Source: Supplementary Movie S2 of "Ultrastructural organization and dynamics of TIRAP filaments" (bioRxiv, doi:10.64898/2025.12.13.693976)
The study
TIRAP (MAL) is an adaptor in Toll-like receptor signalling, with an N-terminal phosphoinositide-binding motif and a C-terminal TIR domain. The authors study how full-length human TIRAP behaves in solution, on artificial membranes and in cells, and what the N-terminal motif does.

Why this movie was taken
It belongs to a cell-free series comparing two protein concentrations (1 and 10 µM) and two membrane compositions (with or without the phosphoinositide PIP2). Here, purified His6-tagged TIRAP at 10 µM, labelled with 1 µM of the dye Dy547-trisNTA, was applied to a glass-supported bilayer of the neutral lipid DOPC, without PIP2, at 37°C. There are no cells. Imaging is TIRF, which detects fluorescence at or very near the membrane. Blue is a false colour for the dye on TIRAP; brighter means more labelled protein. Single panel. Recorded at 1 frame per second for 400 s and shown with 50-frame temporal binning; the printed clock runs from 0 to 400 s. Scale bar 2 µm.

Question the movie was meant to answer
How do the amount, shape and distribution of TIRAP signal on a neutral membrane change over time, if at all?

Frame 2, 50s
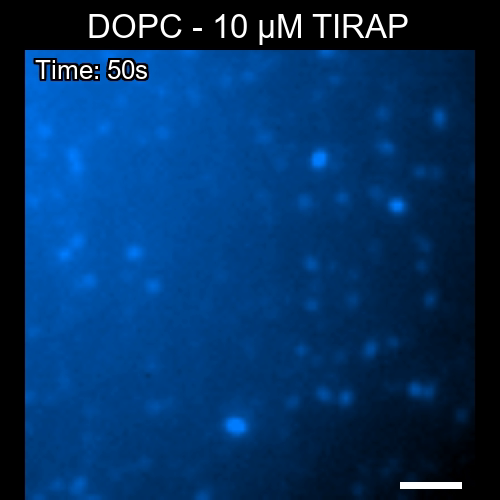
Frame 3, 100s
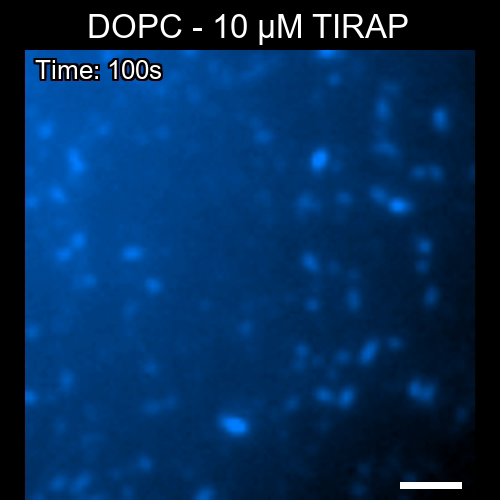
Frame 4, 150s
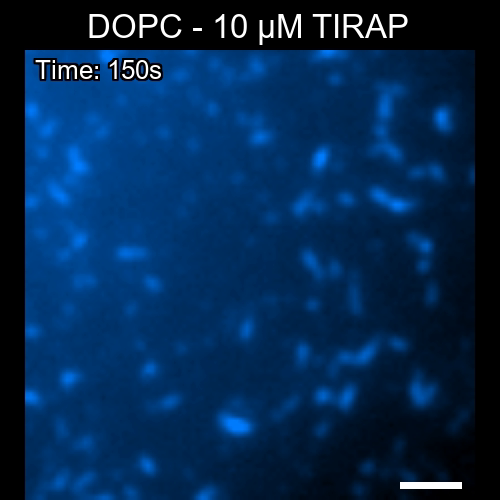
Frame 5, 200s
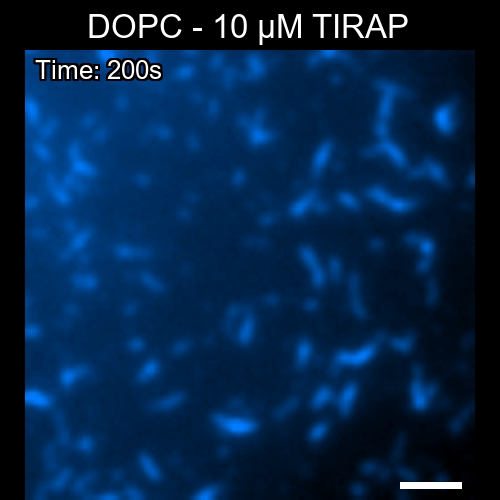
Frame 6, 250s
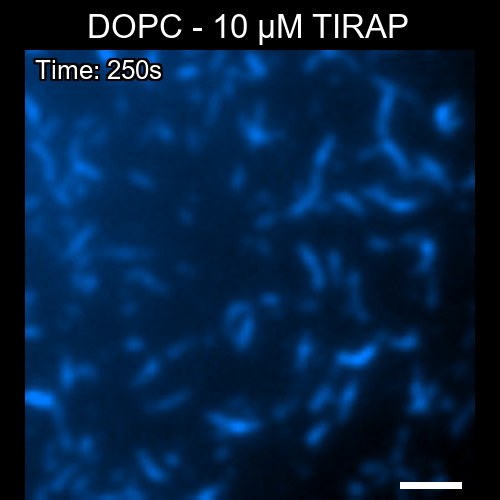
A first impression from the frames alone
Rows of separate puncta seem to prefigure later continuous strands, so filaments may lie down onto, or fill in along, an unseen track. Seen: the upper-right chain is first visible as a row of spots at 100-150 s and is nearly continuous by 200-250 s; spots in the lower right likewise become linked along shared lines. Inference: independent nuclei growing at random should not often line up with the line they later form. Possible explanations are a filament held mostly beyond the evanescent field that touches down at points and then zippers onto the bilayer, secondary nucleation near existing tips, or a scratch or defect line in the bilayer. The first would mean part of the apparent elongation is landing rather than polymerisation. Chance alignment in a crowded field has not been ruled out.

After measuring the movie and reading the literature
Dots join into strands without a clear track
On an artificial membrane, separate spots of the protein TIRAP grow and join into longer strands, with at most a weak tendency to point towards their neighbours and no sign of long ready-made filaments arriving, though the mechanism was not tested directly.

What could not be tested comes first: the movie has 50 s bins, one colour and no axial information, so gap closure, landing and bilayer defects cannot be watched directly.

TIRAP at 10 uM on a neutral bilayer begins as spots and ends as strands. The reader noticed rows of spots along later strands and proposed an unseen track. For one chain the observation is real: two spots at 50-100 s gain a third between them at 150 s and form one strand by 200 s, without drift. The lower right is weaker: one or two pairs fuse, while other neighbours become separate parallel rods.

The general inference is not supported. Across the field 8-11 strands contain two or more of 49-52 early puncta, as many as random growth from the same positions produces (8.3-9.4±2; a check, approximate). Objects that appear without earlier signal are short: 0 of 144 in the two 10 uM movies exceed 0.97 um, so no long ready-made filament arrives. Strands appear later the farther they lie from earlier signal (rho 0.46 and 0.62), which fits outward growth but also zippering from contact points. New spots are not concentrated ahead of tips (5 of 59, 7 of 39, both at chance).

Direction gives a mixed answer. If half the filaments pointed at their nearest neighbour, the mean angle would be 26-31 degrees; the observed means are 36.6-46.4, so a strong track is excluded. Yet 15 of 16 overlapping comparisons lie below the random mean and 3 reach p<0.05, including PIP2 puncta at 100 s (36.6 degrees at 300 s, p 0.013), and closer pairs lean more. Two peaks on one short rod may explain this; a weak true bias may too. Collinear triplets are at chance in number, but high in fraction in some settings, and that test lacks power. An early strong excess was a border artefact.

At 10 uM with PIP2, joining repeats (1 of 1); at 1 uM only puncta are seen (2 of 2).

The best account is mainly independent nucleation, outward growth and contact (about 72%). Addition of subunits at ends is inferred. The paper already reports filaments emerging from clusters and elongating (Fig. 2; Supplementary Fig. 4), though not alignment. The nearest paper read, FtsZ on bilayers, shows independent sites growing into a mesh, with strong shared orientation. What remains new is a possible weak lean, unproven. Raw 1 s frames, variable-angle TIRF and a lipid dye would decide.

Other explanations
(1) Filament above the evanescent field touching down and zippering, about 10%. For: inserted bead; weak lean; distance-ordered filling fits it too. Against: 0 of 144 new objects exceed 0.97 um; no strong shared axes. Short-range landing untested.
(2) New nuclei near, or aligned with, existing filaments, about 12%. For: inserted bead, weak lean. Against: new objects in a 20 degree cone ahead of tips, 5 of 59 vs 6.4±2.3 (DOPC), 7 of 39 vs 7.3±2.3 (PIP2).
(3) Scratch or defect line, about 4%. Against: the chain bends and branches. Untested: no lipid image of this field; FRAP (Supplementary Fig. 4a) is not of this spot.
(4) Optical beading of one short rod, about 2% as a full account; it probably contributes at 16-20 px spacing.

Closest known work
Nearest: PMC6566678 (passages read), FtsZ on a DOPC-based bilayer by AFM. Same: growth starts independently at separate sites and extends from both ends until blocked, forming a mesh. Differs: it reports shared orientation between distant nuclei, ascribed to membrane tension; other protein, covalent tether, GTP. PMC10288637 (passages read): Abeta42 clusters along fibril sides; the parent fibril is visible and daughters detach. PMC8110528 (passages read): MAL TIR filaments in solution and one-ended MyD88 TIR crystal growth; no membrane. PMC9301912 (abstract only): IAPP secondary nucleation at membranes, bulk kinetics. Left as new: only a possible weak neighbour-directed lean, not established. Searches for filaments landing on bilayers found nothing closer.

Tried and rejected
First collinearity analysis (53 of 248 triplets, fraction 0.214 vs 0.112±0.017) included 12 px of black border, detected as a line of spots; discarded. With the crop corrected the excess in number went. The spoke test in a check (toward-neighbour p 0.004 for DOPC 100 s puncta at 150 s; 0.001-0.014 for PIP2 100 s puncta at 200-400 s) used the same bad crop and was not repeated in that form; the corrected axis test replaced it and kept a weaker lean. Permutation version on the corrected crop: strict DOPC p 0.043 (50 s to 400 s) and otherwise 0.05-0.50; strict PIP2 100 s puncta p 0.005 and 0.013 at 300 and 400 s. Collinearity shown to lack power. Drift excluded. Tip-cone test negative.

